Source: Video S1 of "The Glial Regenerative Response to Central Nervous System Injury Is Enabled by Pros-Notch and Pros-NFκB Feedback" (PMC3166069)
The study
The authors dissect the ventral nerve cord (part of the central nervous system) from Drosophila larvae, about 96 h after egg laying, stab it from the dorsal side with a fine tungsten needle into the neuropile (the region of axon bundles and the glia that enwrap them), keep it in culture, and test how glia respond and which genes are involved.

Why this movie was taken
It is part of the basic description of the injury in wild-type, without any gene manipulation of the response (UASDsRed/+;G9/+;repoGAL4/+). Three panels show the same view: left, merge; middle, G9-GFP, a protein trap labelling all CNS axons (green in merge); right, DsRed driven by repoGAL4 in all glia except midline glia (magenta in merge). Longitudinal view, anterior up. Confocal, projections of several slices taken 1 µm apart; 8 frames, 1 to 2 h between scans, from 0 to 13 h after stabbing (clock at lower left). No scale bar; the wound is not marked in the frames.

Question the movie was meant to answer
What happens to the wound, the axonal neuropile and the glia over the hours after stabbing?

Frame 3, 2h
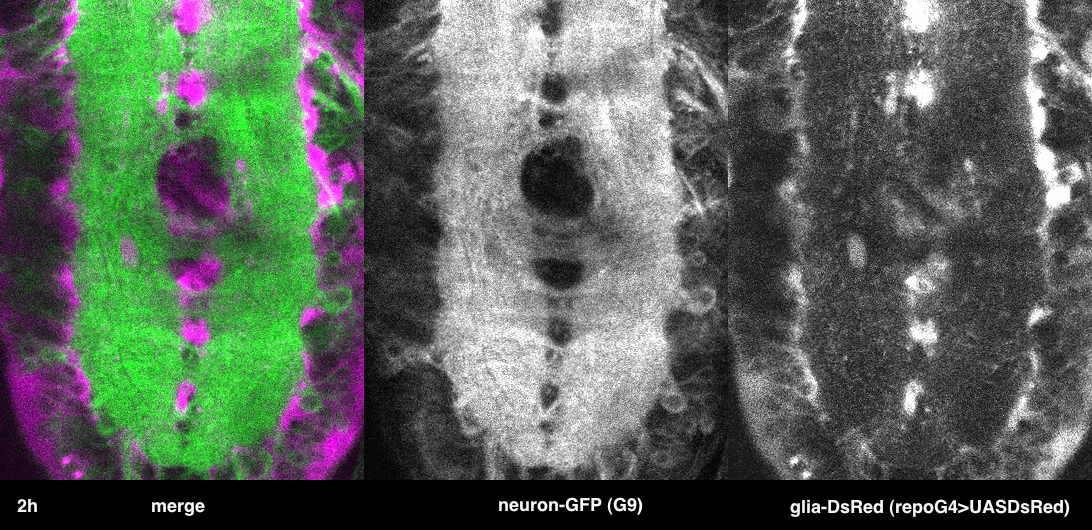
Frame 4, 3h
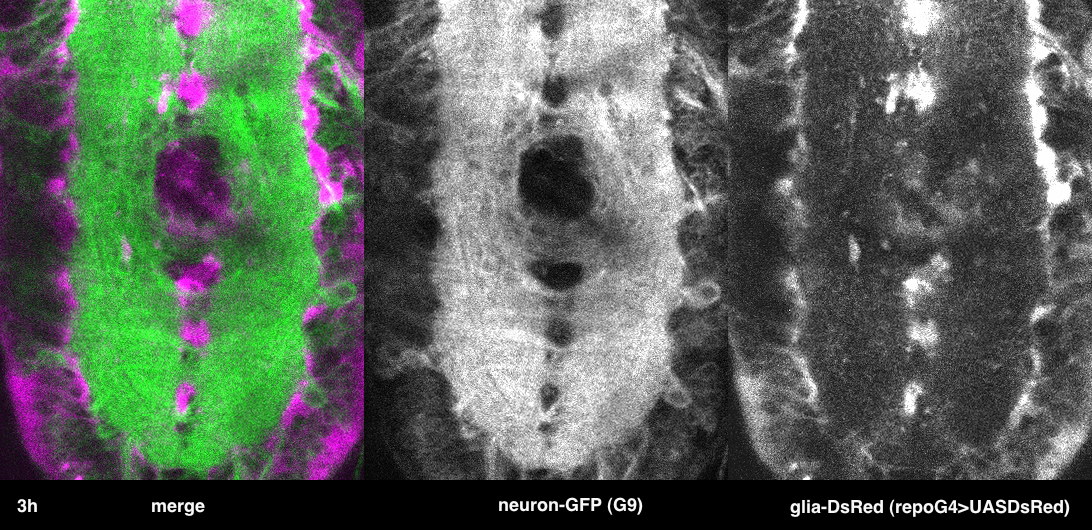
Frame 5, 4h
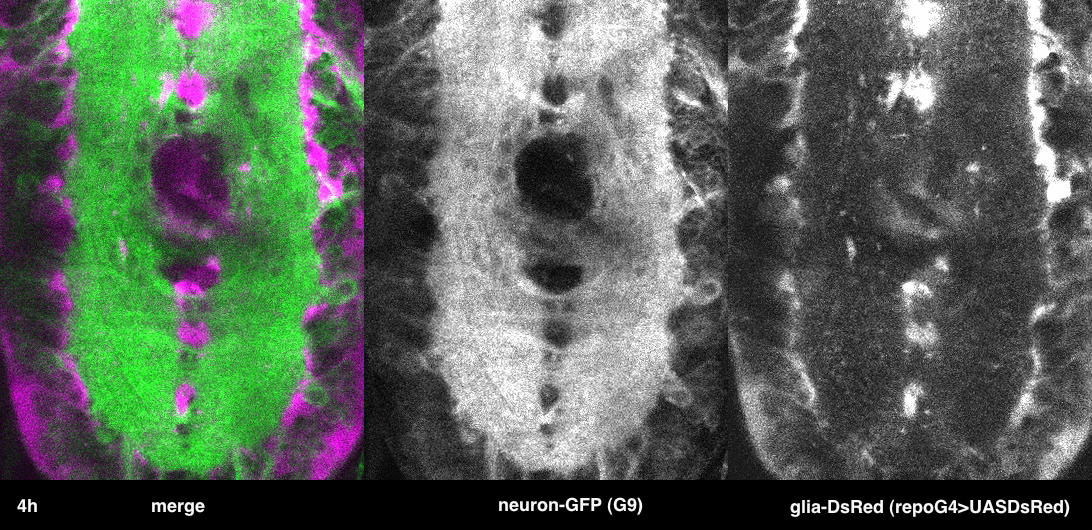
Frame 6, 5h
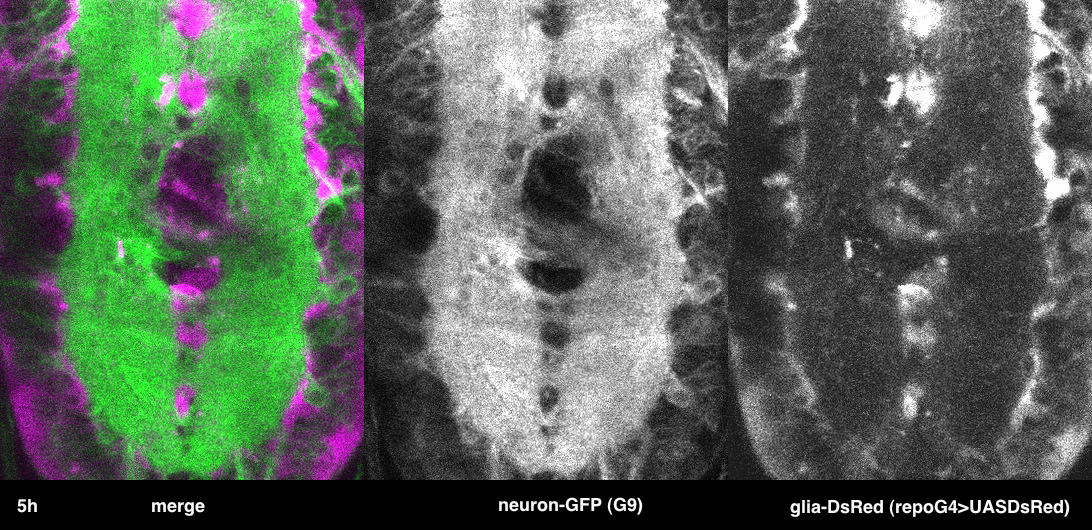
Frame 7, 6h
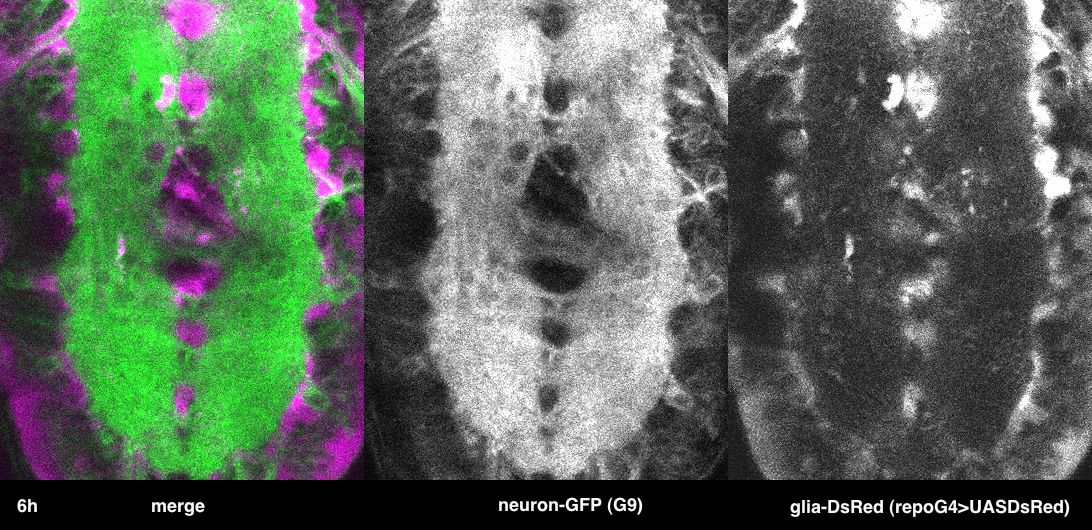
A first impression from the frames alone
Round GFP-poor, mostly DsRed-poor profiles accumulate beside the wound and persist while it shrinks. Seen: small round spots appear from 3 h, become distinct around the anterior rim at 5 h, and flank the wound on both sides at 6 h. An elongated pocket opens ahead of the wound on the torn side at 4 h. Inference: these are likely vacuoles from degenerating axons or failed glial ensheathment, and they follow a different time course from the main hole, so wound closure and neuropile integrity may be separately controlled.

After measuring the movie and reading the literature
Vacuoles beside the fly nerve-cord wound: already reported
Small round holes do open in the axon tissue around a needle wound in a fly larval nerve cord and are still there as the main hole begins to shrink, but the source paper already describes, pictures and includes them in its wound measurements.

No test that identifies the contents of these profiles could be run: the movie has no dye, nuclear or death marker, no depth, and no live unstabbed cord. The idea that closure and vacuoles are separately controlled came out unsupported.

When a fly larval nerve cord is stabbed, the axon tissue beside the wound becomes pitted with small round holes. The first reader saw these in Video S1, and they are real. Of five profiles followed in fixed windows, none was darker than the same search in undamaged posterior neuropile at 0 h, three were at 3 and 4 h, four at 5 h and five at 6 h. Glial DsRed is not raised in them, but is not clearly lowered either. These windows were picked from late frames in one cord, and automatic counts are unreliable because bright specks are as common as dark ones.

The description needs correcting. The main hole first grows, peaking at 4 h (3609 to 6795 px), then falls to 4236 px at 6 h and 2335 px at 13 h. The profiles therefore start during expansion and overlap shrinkage only at 5-6 h. At 6 h the strict detector finds five on the left and none on the right. Persistence to 13 h could not be tested.

The best explanation is ordinary injury vacuolisation. Similar holes appear in all four other stabbed cords, abundantly in three and briefly in the one with glial NotchICD. Anterior tissue far from the wound had none in S2 or S5. The paper's electron microscopy shows glia-lined vacuoles, one holding a degenerating axon, and its fixed unstabbed panel has none. What causes them in this movie remains inference.

The paper reports all this. Its legend for this movie says that the wound expands and vacuoles form, and Figure 10A prints these frames with the holes visible. Later work on crush injury and a review describe the same.

What the paper does not plot is hole and vacuoles separately; its wound area is their sum. In wild-type Video S2 both decline together. In the Notch mutant movie the hole seems to close while lateral dark area rises, but the vacuole count does not rise and an undamaged midline channel fades too, so focus or haze could produce it. Scoring hole and vacuoles apart in the original stacks, per genotype, would settle it.

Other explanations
1. Unlabelled cell bodies, nuclei or dead glia: about 5%. FOR: similar round shape; GS2+ glial debris lies in wounds (Fig. 2A,B) and small apoptotic bodies in stabbed pros mutants (Fig. S7); Caspase+ cells rise after stabbing (Fig. 9E). AGAINST: Fig. 2E and 3F,G show glia-lined holes. Not tested in this movie: no nuclear or death marker.
2. Focus or drift: about 3% for the followed rim profiles, higher for the distant 13 h ones. FOR: the uninjured midline channel's apparent area changed too (188 to 340 px by 6 h, 410 at 13 h). AGAINST: rim A and B stay below the null at 3, 4, 5 and 6 h.
3. Noise or display scaling: under 2% for the followed profiles; likely for many weak spots.
4. Culture damage rather than the stab: not excluded for the posterior 13 h holes; the fixed unstabbed panel in Fig. 2E and clear anterior tissue in S2 and S5 argue against it.

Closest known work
Nearest: PMC3166069 (source; opened): same vacuoles, same movie. Left as new: only the separate tracking of hole and vacuoles, which the paper pools. PMC5004445 (opened at matching passages): crush injury also makes neuropile holes filled by GS2+ glia, and the wound expands then shrinks; no separate vacuole time course in the passages read. PMC6419527 (opened at passages): review linking lesion expansion to vacuole formation and shrinkage to glial responses; kon knockdown leaves a non-shrinking, heavily vacuolated wound. PMC8214735 and PMC11888597, opened: adult CNS injury, no vacuole passage by word search. PMC3168872: synopsis, search result only, not opened.

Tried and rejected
First script failed on a missing module. Loose blob detection: no specificity. Strict detection: near-wound localisation of dark hits, but bright hits as common, so no count-based time course is claimed. Separate control: wild-type S2 went against it; Notch-ts1 failed its focus control and its vacuole count did not rise. S6 lateral dark % mixes vacuoles with shading and is used only qualitatively. S7 had 3 anterior dark hits at 0 h, so anterior absence is not universal. Testing persistence at 13 h failed because the null region holds vacuoles.

